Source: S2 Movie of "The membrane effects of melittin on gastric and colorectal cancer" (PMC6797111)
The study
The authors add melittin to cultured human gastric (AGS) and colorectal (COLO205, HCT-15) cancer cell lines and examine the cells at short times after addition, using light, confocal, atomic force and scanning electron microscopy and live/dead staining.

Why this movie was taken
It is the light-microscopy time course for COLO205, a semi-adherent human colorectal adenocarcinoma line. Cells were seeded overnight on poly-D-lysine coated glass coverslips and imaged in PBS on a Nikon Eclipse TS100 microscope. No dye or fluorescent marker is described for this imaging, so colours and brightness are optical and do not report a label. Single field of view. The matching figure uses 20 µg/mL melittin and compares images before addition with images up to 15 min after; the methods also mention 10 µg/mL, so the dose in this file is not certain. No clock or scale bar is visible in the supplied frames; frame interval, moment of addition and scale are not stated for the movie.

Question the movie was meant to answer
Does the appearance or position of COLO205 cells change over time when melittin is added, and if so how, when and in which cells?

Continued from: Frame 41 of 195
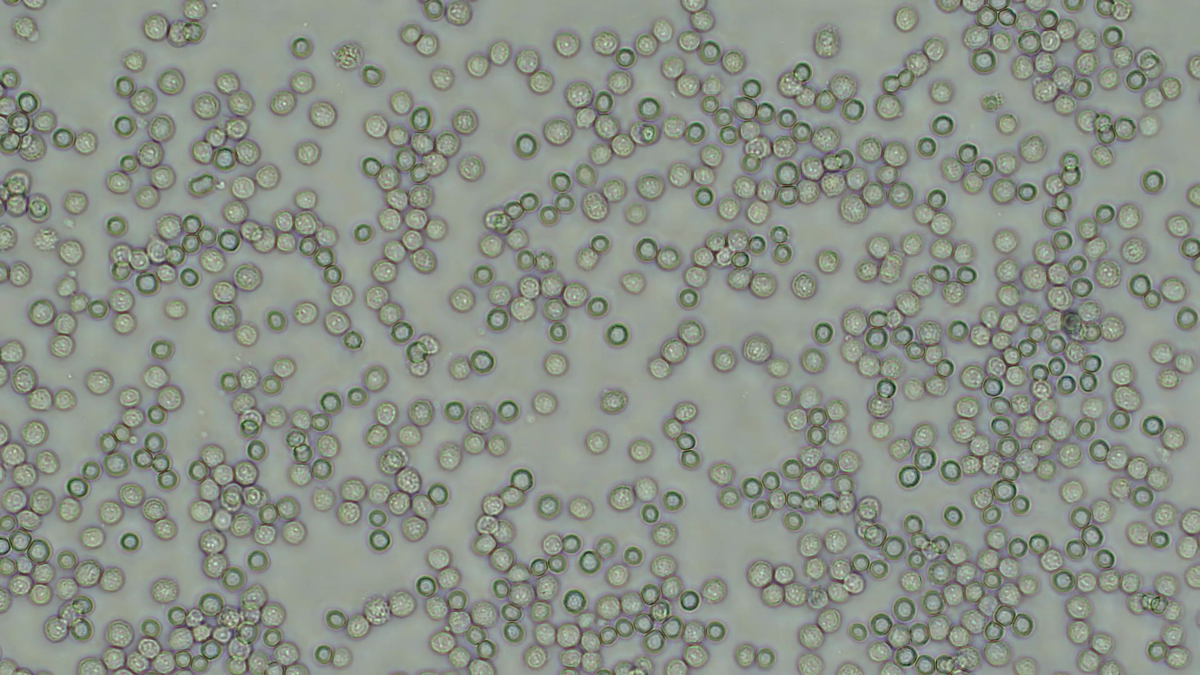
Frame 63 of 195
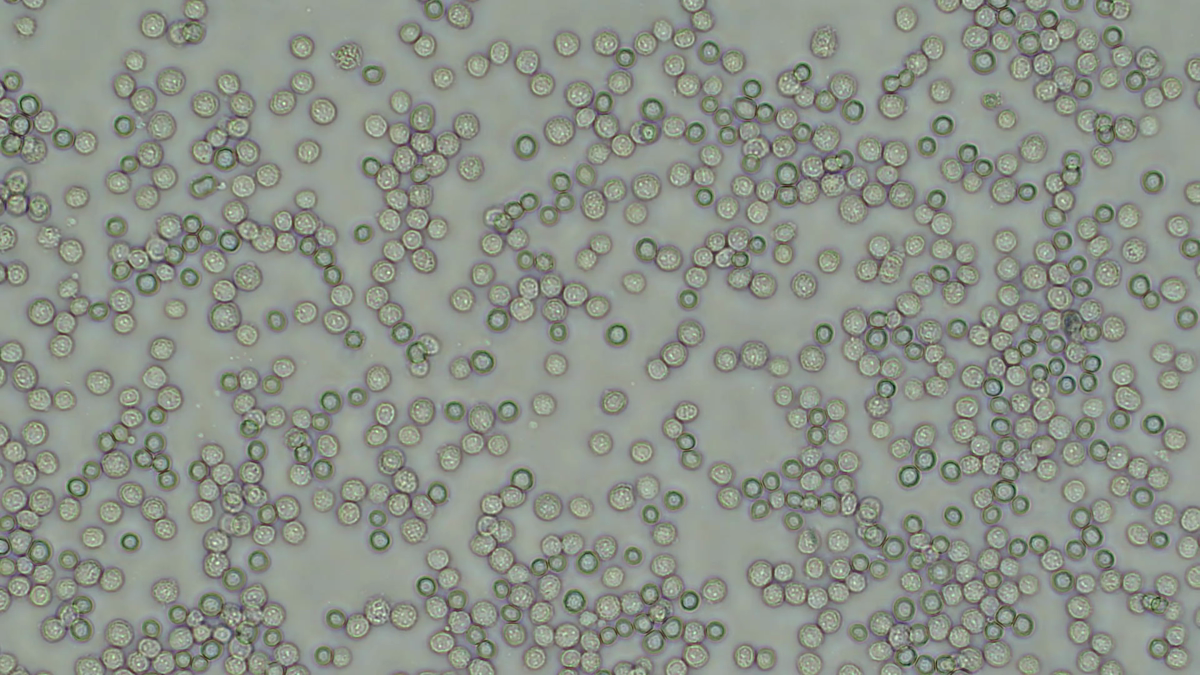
Barrier failure keeps adding COLO205 cells from the refractile minority, still singly and with no front, but recruitment is slowing: among well-separated cells the refractile share falls only from about 35% to 30%, mostly before frame 50. A lone cell above the lower central cluster loses its dark rim early in the interval and widens into a granular disc. A compact cell beside the upper central cluster fades slightly later, and the lone cell beside the ragged one near the top also converts. Compact cells can therefore fail too; small size at most delays the event.

Some cells still hold. The large single near the centre, the elongated doublet on the left and the third cell of the short chain remain refractile, while the lowest cell of that chain starts to lose its rim just at the end. Prolonged survival fits either slower damage or effective repair, perhaps with less free peptide as membranes and debris bind it; the frames cannot separate these.

Older pale cells neither regain density nor break apart, and nearly all stay put. If protein has leaked out, the osmotic drive to swell should have run down, which may explain why they stop widening instead of bursting.

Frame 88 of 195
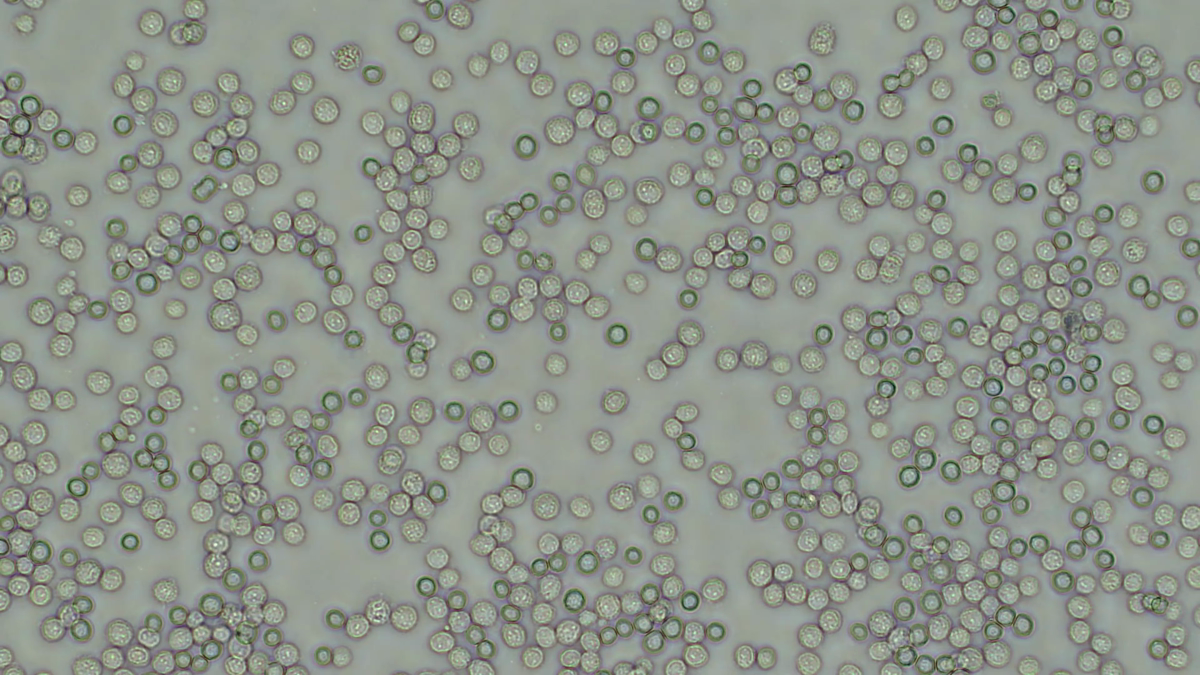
Barrier failure has slowed to a trickle. Across more frames than in the previous interval, most COLO205 cells that were refractile stay so, including the large single near the centre, the elongated doublet on the left and the third cell of the short chain. The lowest cell of that chain converts: its rim, thinning at frame 63, is mostly gone by frame 66, and it widens into a granular disc by about frame 75 while its touching neighbour above stays dark. In the arched chain on the left, a cell between two refractile ones starts to fade slowly, and several cells already thin-rimmed finish paling.

The earlier steady recruitment has therefore given way to a near-plateau. Free melittin may be depleted by binding to cells and debris, or the survivors may bind less or repair faster. In lipid vesicles, membrane-active peptides often cause a burst of leakage that declines or stops before the contents are gone, because pores are transient (PMC12415194), so a similar relaxation is possible. A dark rim shows only retained optical density, not viability; some compact holdouts could be condensed cells.

Pale cells neither recover nor fragment, and they stay attached. Loose dark debris shifts and gathers over the right-hand cluster, showing that unanchored material still drifts while the cell shells remain held.

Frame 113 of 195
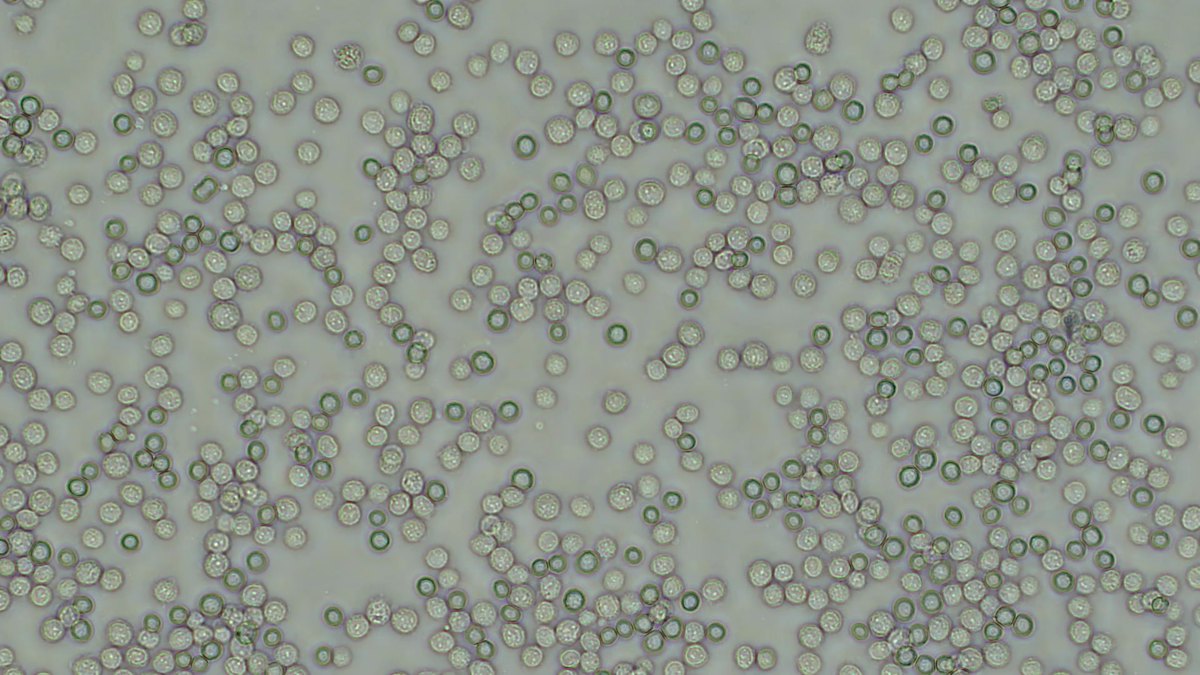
Barrier failure in the COLO205 population continues as a trickle, so the near-plateau is not a complete stop. A large refractile cell at the upper central cluster, which had held since the start, begins to lose its dark rim around frame 95 and is granular and wider by frame 113. The middle cell of the arched chain on the left also fades between two neighbours that stay dark. Both take well over ten frames, slower than the quickest early conversions. The large single near the centre, the elongated doublet on the left and the third cell of the short chain keep their dark rims.

If each survivor still faced the earlier risk of failing, far more conversions should have occurred over this many frames. The damaging drive has therefore probably fallen, through depleted free peptide or relaxed pores, or most remaining cells are a less susceptible group; the slow pace of the late failures fits weaker damage but does not prove it. Only a fresh dose or a viability dye could separate these.

The pale cells hold their granules and places, with no visible resealing that restores optical density and no break-up. That fits shells that have run down their osmotic gradients, probably still held by residual cortex and adhesion. The debris over the right-hand cluster stays lodged there, so little flow now disturbs the layer.

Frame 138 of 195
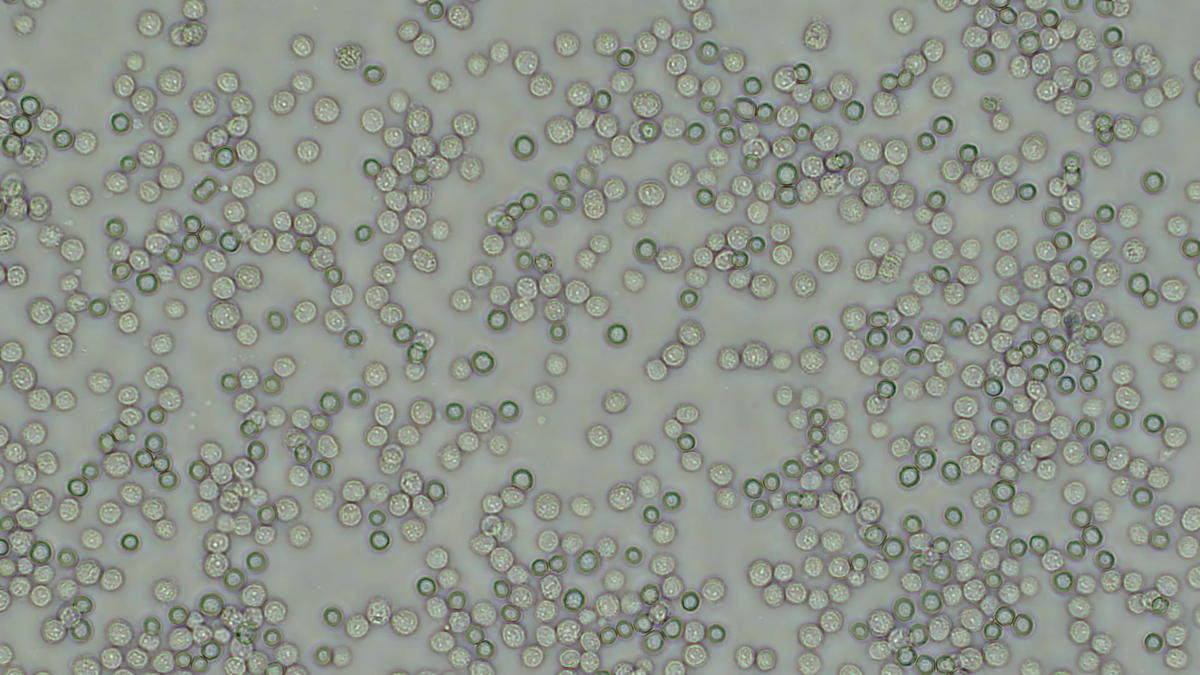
The near-plateau in barrier failure continues, and the COLO205 cells remain split between refractile survivors and pale, leaky shells. The large single near the centre, the elongated doublet on the left and the third cell of the short chain keep their dark rims. The two cells that began to fail late, at the upper central cluster and in the arched chain on the left, complete their conversion into granular discs with no sign of reversal. In the lower central cluster a large refractile cell has a thinner rim than before, and a compact cell, one of a close pair in the central clusters, may have become more granular; neither counts as a clear conversion.

The scarcity of new failures strengthens the view that the damaging drive has fallen or that the survivors are less susceptible. Active repair is a less certain explanation: plasma-membrane resealing is calcium-dependent (PMC4814109), and many PBS formulations lack calcium, though this one's composition is not stated.

The pale cells hold their granules and positions, so the shells neither regain optical density nor visibly disintegrate, and losing the barrier still has not loosened their attachment.

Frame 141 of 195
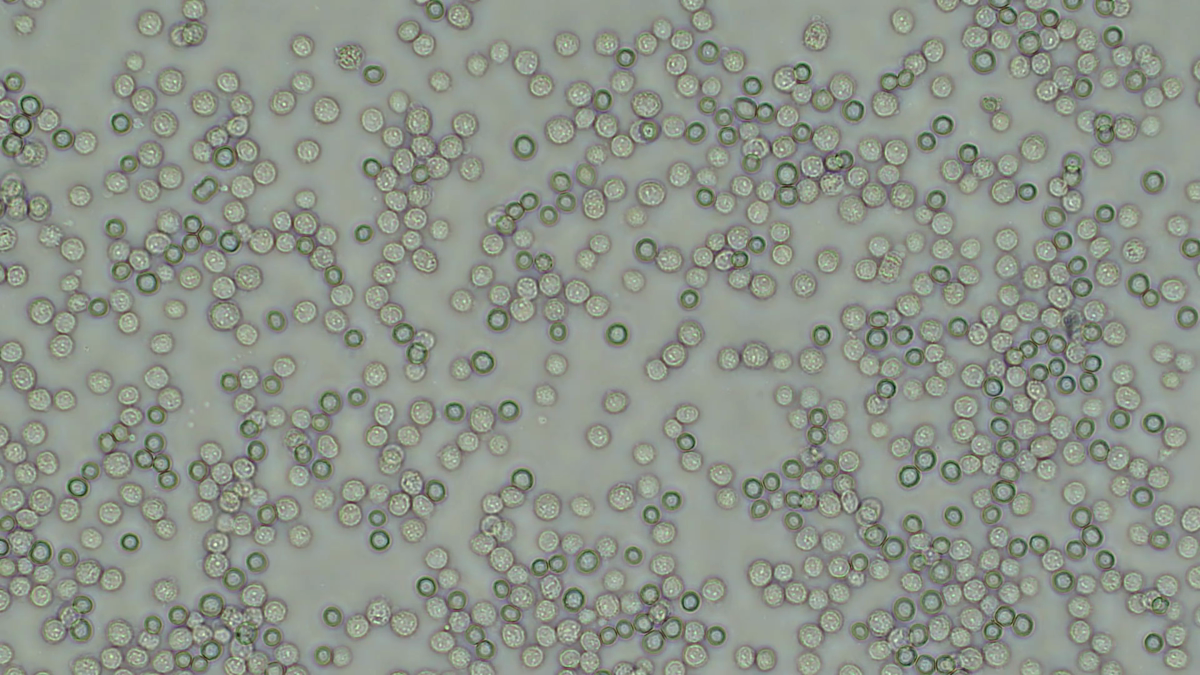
The COLO205 cells show no visible change over these three frames. Refractile survivors such as the large single near the centre and the elongated doublet on the left keep their dark rims, while the pale shells keep their width, granules and places, even where the two kinds of cell touch in the right-hand cluster. The step is too short to test the plateau further: with conversions already this rare, none would be expected in so few frames whether damage has stopped or merely slowed.

The debris lodged over that cluster only flickers in outline without travelling, so no renewed flow or fresh addition of liquid is evident. The survivors therefore probably still sit in the same, perhaps peptide-depleted, bath, and their persistence here adds nothing to decide between spent melittin and lower susceptibility.

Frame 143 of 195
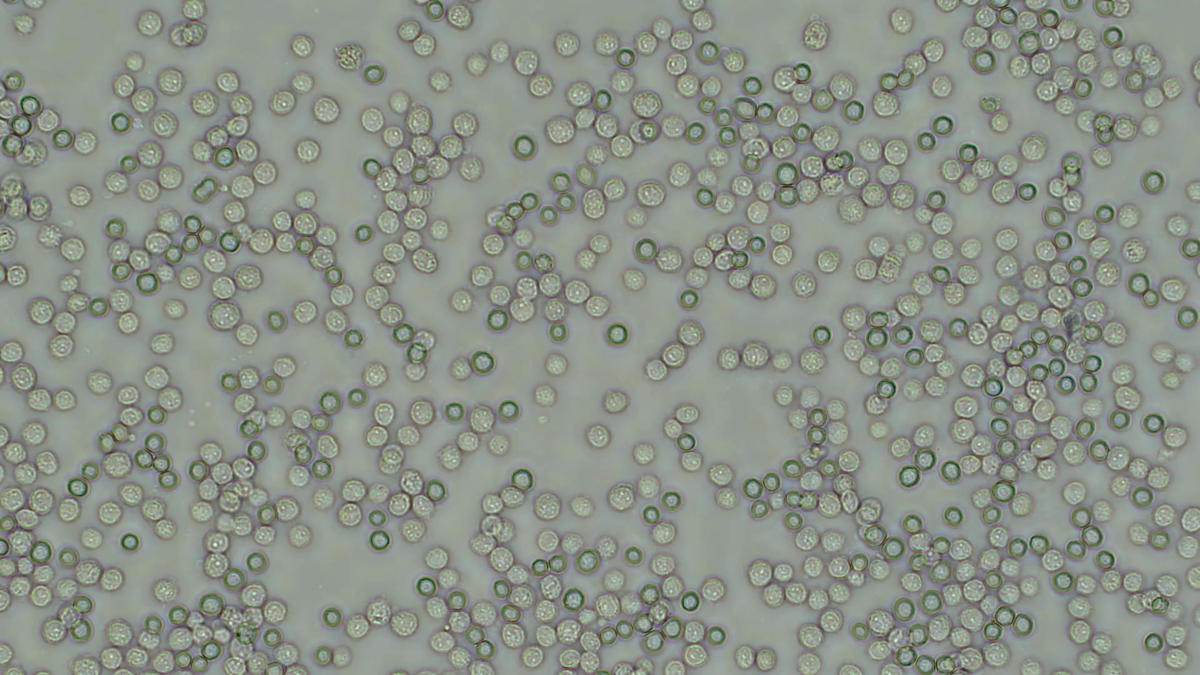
The COLO205 population stays split, with no cell visibly crossing from refractile to permeabilised over these two steps. In the sparse central region, where individuals are easiest to follow, the large dark-rimmed single and the two refractile cells flanking a wide pale one keep their rims, while the granular shells around them keep their width and contents. The compact cell I described as more granular, in a close pair there, still has its mottled interior beside a smoother partner. It has neither widened nor lost its remaining dark edge, so it may be condensed or only partly damaged rather than converting by the fast route seen earlier.

Anchored cells and shells also hold their places, which implies no renewed flow. So short a stretch cannot show whether the damage has ended or merely become rare.

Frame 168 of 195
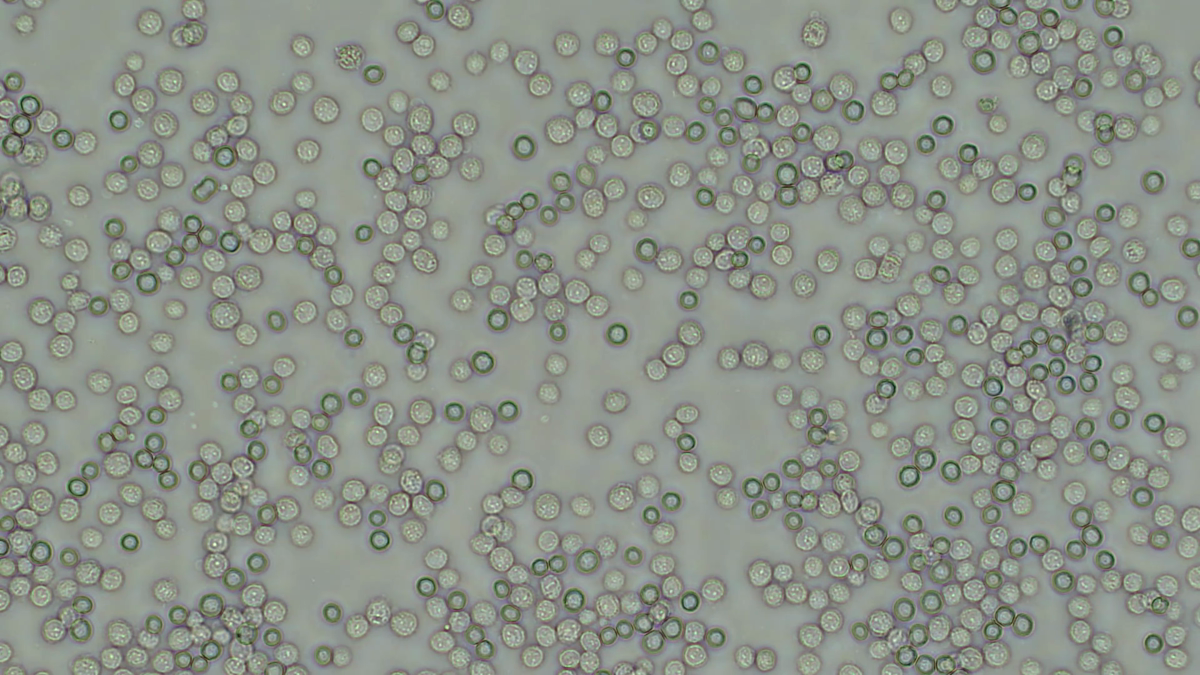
The COLO205 population stays on its plateau, with survivors and leaky shells persisting side by side and no abrupt barrier failure. Over this longer stretch the large single near the centre, the elongated doublet on the left and the third cell of the short chain keep their dark rims. In the dense right-hand cluster, refractile cells touching pale ones also hold, so contact with a permeabilised neighbour does not by itself bring down a cell. Still, the large refractile cell in the lower central cluster continues to lose rim darkness very slowly, which may be a slow leak or a small change in focus at that cell.

Conversions have now been rare for about 80 frames, which argues against a steady risk still acting on equally susceptible cells; spent peptide and a resistant subset both remain possible.

Most shells keep their width and granules, but the pale lowest cell of the short chain narrows, sharpens in outline and shifts beneath its dark neighbour. An empty envelope being pulled in by residual cortex, or partly letting go of the substrate, would look like this. Loose debris also rearranges over the short column of dark cells right of the lower centre. Weak local drift therefore continues, but permeabilised cells neither detach in numbers nor disintegrate.

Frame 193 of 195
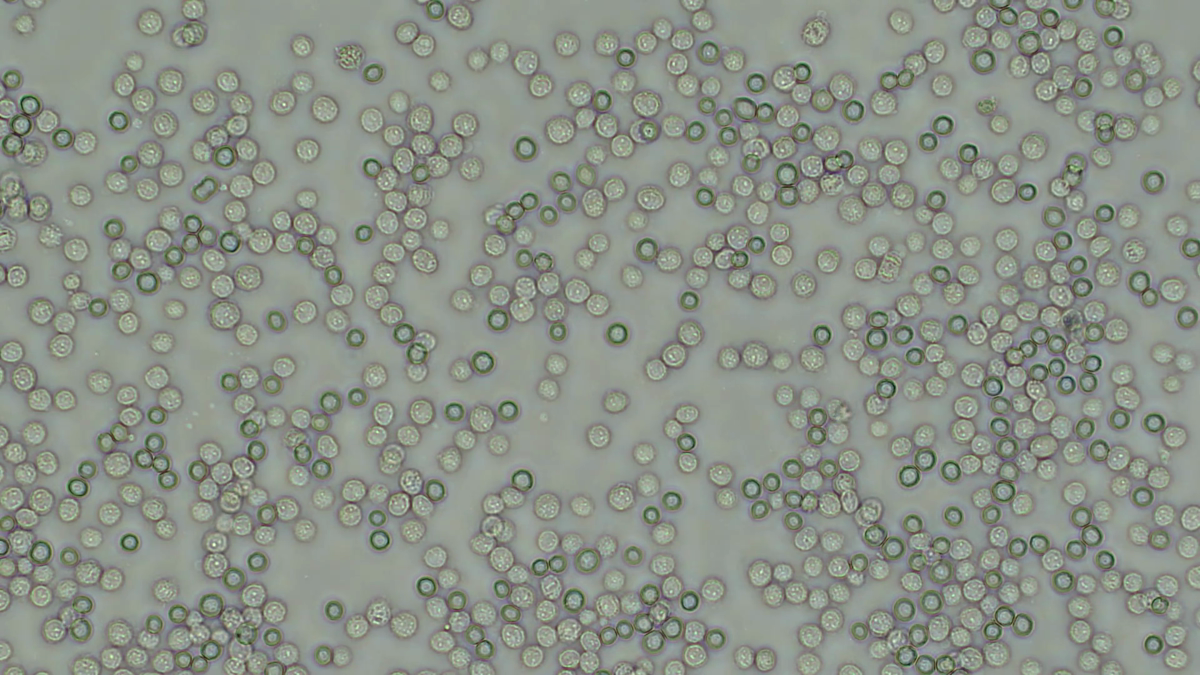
The COLO205 population nears the end of the movie still divided into refractile survivors and leaky shells, with no conversion that I can follow to completion. The large single near the centre, the elongated doublet on the left and the third cell of the short chain keep their dark rims, while the shells, including the narrowed lowest cell of that chain, hold their outline and granules. In the lower central cluster, the large refractile cell and a compact single near it grow slightly paler at the rim without turning granular, so a few survivors may be leaking slowly rather than fully resisting.

This further quiet stretch makes continued, uniform killing less likely, but still cannot separate spent peptide from lower susceptibility.

Weak drift persists: debris loosens and rearranges beside the short dark column right of the lower centre, and a few refractile cells shift by a fraction of their diameter. Since those cells keep their rims, they are probably rocking on sparse attachments rather than responding to new damage. Permeabilised cells therefore remain as attached remnants, not visibly fragmenting. Refractility shows that survivors retain dense contents, but not that they are healthy, and without an untreated field melittin remains the probable cause of the loss in the others.

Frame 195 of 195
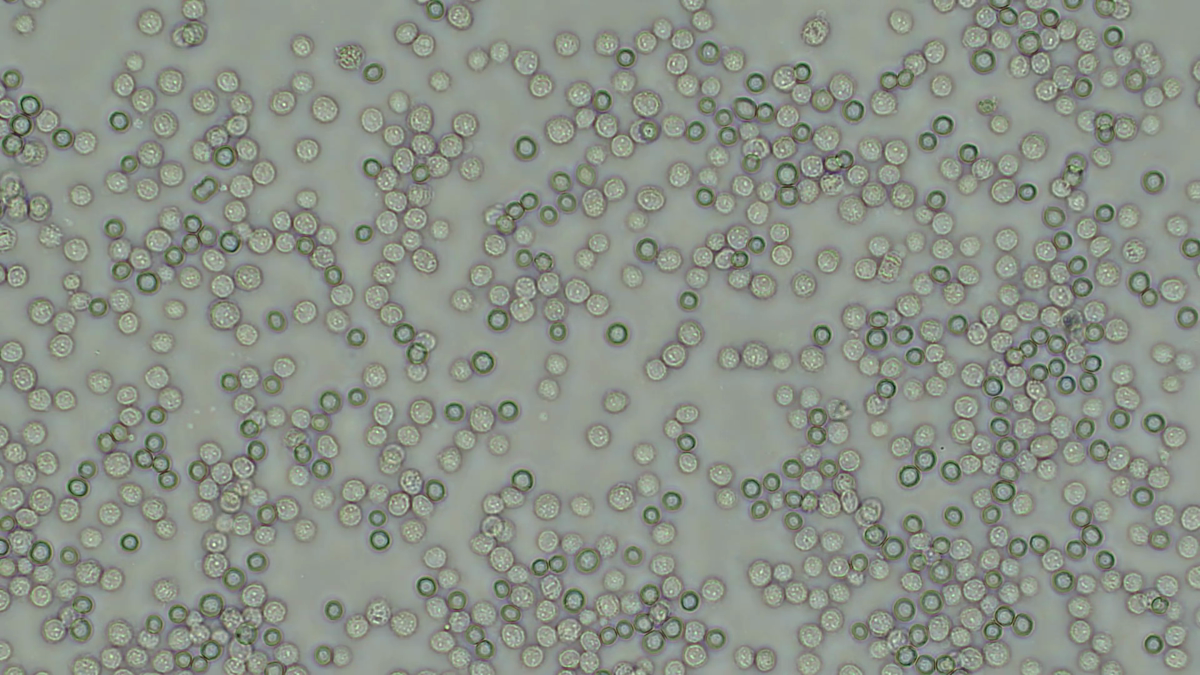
The COLO205 cells end the movie without visible change. The large single near the centre, the elongated doublet on the left and their refractile peers keep dark rims, the pale shells keep their width and granules, and all stay in place. Two steps are too few to test the plateau further.

Over the whole movie, position and appearance changed in separate phases. Early flow displaced weakly held cells. Anchored cells then lost optical density one at a time, some within about three frames and others over tens of frames, after very different delays, until recruitment slowed to a trickle with roughly three in ten still refractile. That pattern fits melittin permeabilising membranes past a cell-specific threshold and at cell-specific rates, leaving swollen, leaky remnants that neither fragment nor detach in numbers. Whether the survivors resisted or the peptide ran out, and whether they are still viable, remains open without a viability dye or an untreated field.

